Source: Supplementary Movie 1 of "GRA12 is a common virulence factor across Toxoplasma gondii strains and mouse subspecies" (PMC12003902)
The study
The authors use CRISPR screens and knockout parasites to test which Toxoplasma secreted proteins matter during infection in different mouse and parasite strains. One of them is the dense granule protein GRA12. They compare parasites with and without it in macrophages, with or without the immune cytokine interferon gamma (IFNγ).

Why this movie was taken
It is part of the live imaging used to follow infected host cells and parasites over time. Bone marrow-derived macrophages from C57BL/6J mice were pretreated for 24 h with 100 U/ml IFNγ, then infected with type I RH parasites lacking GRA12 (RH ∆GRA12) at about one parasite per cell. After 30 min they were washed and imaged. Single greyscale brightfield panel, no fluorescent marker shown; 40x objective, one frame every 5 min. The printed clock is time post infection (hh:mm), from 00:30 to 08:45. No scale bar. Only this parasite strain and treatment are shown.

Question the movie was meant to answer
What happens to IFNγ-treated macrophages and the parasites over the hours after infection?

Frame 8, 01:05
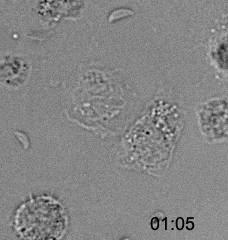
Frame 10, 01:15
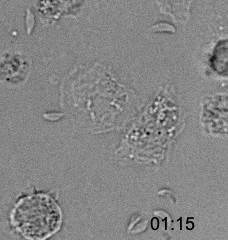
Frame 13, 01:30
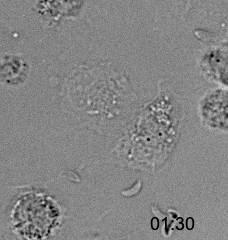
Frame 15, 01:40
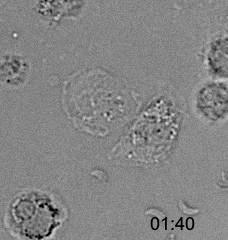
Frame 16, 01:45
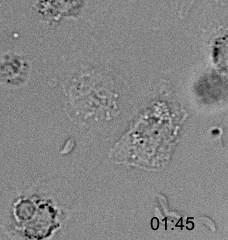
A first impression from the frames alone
Thin, spread, folded macrophages still appear at the field edges late, so not every host nearby is dead. Seen: a pale, spread, ruffled cell margin appears at the upper border early (00:55, 01:15, 01:25, 01:50). Similar thin folded cells appear there again at 05:50, 06:05, 07:05 and 08:15, and another lamella appears at the lower right at 08:30. They come and go between sampled frames, as active margins do. The notes describe the late field as motile parasites among dead or inert hosts and do not account for these. Inference: some IFNγ-treated macrophages stay active past 8 h beside free parasites, perhaps because they were never invaded, or because they cleared the parasite without dying. At about one parasite per cell, random infection would leave roughly a third of cells uninfected. This changes the reading from uniform host death to mixed fates.

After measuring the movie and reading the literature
A probably live macrophage edge persists late
At the edge of the picture, thin sheets that look like the moving margins of live macrophages push in and pull back until about 8.5 hours after infection, which fits the paper's own graphs showing that only about half of the host cells have died by 9 hours.

The three hosts labelled in the paper's figure of this crop die: two burst and one blebs. Do pale folded sheets at the borders show that some macrophages remain active late?

What could not be tested comes first. There is no viability dye, infection marker, wider field or control movie. My attempt to calibrate margin motion on in-field cells failed to separate live from burst cells. Being alive is therefore inferred from form and repetition.

The sheets are real. All 9 named appearances have structure there; 8 are clear and 1 (05:50) is faint and granular. Across all 100 frames the upper border has 10 clear episodes, 5 after 05:00, and 6 faint or debris-mixed ones. Past 8 h there are just two events: the upper border at 08:10-08:15 and the lower right at 08:30-08:35. The 08:15 sheet reaches 32 px and is absent 5 min later. Image jumps of about 2 px and steady focus cannot explain this.

Repeated entry and withdrawal through one border, with ruffle arcs and no remains, is what a live macrophage margin would do; I put this at about 85% for at least one cell. Against it, the sheets vanish by more per frame than the in-field live cell's margin usually moves, and their texture overlaps that of a burst cell. Flapping dead membrane keeps about 10%.

Why such a cell survived is untested. At one parasite per cell, chance alone leaves about 37% uninfected, so an uninvaded cell is the plain reading. No invasion or clearance was seen in these cells.

The proposed correction, from uniform death to mixed fates, corrects something the paper does not claim. Its propidium iodide data put RH ∆GRA12 death near 50% at 9 h in both mouse strains, and near 58% at 12 h in Supplementary Fig. 5a, with uninfected cells low, at three or five parasites per cell. Fig. 4d shows this crop and labels only dying cells and a parasite. The passages read of text, review file and supplements do not mention the edge cells. The nearest independent paper, on IFNγ-treated fibroblasts, reported that this necrosis was never seen in neighbouring uninfected cells.

What remains is small: the published crop probably contains at least one living edge cell. A whole-field version with fluorescent parasites and a viability dye would settle which cells survive.

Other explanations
(1) Detached membrane or dead sheet flapping or drifting. For: debris and dark floaters pass the right side (frames 26-28, 40-50); withdrawal is larger than for the in-field live cell; no body is seen. Against: same border 10 clear times, never crosses the field, ruffle arcs. About 10%.
(2) Stage shift or focus jump. Against: about 2 px shifts, steady neighbour focus. Under 1%.
(3) Other causes, such as another motile cell type. Nothing specific for it. About 4%.
Within the live reading: the late cells may be different cells from the early one, or have migrated in. For: two separate borders, gaps with no sheet. They would still come from the same exposed well. Not separable here. Infected survivor that cleared its parasite: nothing seen for or against, about 8%.

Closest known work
PMC12003902 (opened, source): population PI curves leave about half the cells PI-negative at 9 h even at MOI 3-5. Not split into infected and uninfected.
PMC2629126 (opened, passages), nearest independent paper: live imaging of IFNγ-treated fibroblasts with avirulent ME49; infected cells died after vacuole rupture, and this was never seen in neighbouring uninfected cells or in infected cells without vacuole rupture or parasite death. Same mixed fates; differs in cell type and parasite strain.
PMC3406079 (opened, passages): cells injected but not invaded exist; a possible, untestable identity for the survivor.
PMC6606796 (search abstract only): GRA12 underpins resistance to IFNγ.
PMC6750930 (search abstract only): macrophage lamellipodia project and retract.
Left as new: only that the published crop itself holds at least one probably live edge cell; no new principle.

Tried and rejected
Image shift and defocus as the cause (rejected). Live-versus-burst margin control: it failed; step medians 7.5 against 7.0 px and 90th percentiles 18.5 against 13.5 px for the centre-left cell, and for the right cell the dead state gave the larger steps (19.6 against 13.0), because passing parasites enter the mask. Texture SD as a live/dead test: overlaps. Frame-to-frame change separated the centre-left cell before and after burst (6.6 against 3.7, background 2.8) but cannot be applied to cells that leave the field; the top-left host stayed at 5.5-5.7 throughout and was not classified. Broad lower-right texture count was dominated by the printed clock, so that border was read by eye. Automatic parasite length found one object only.

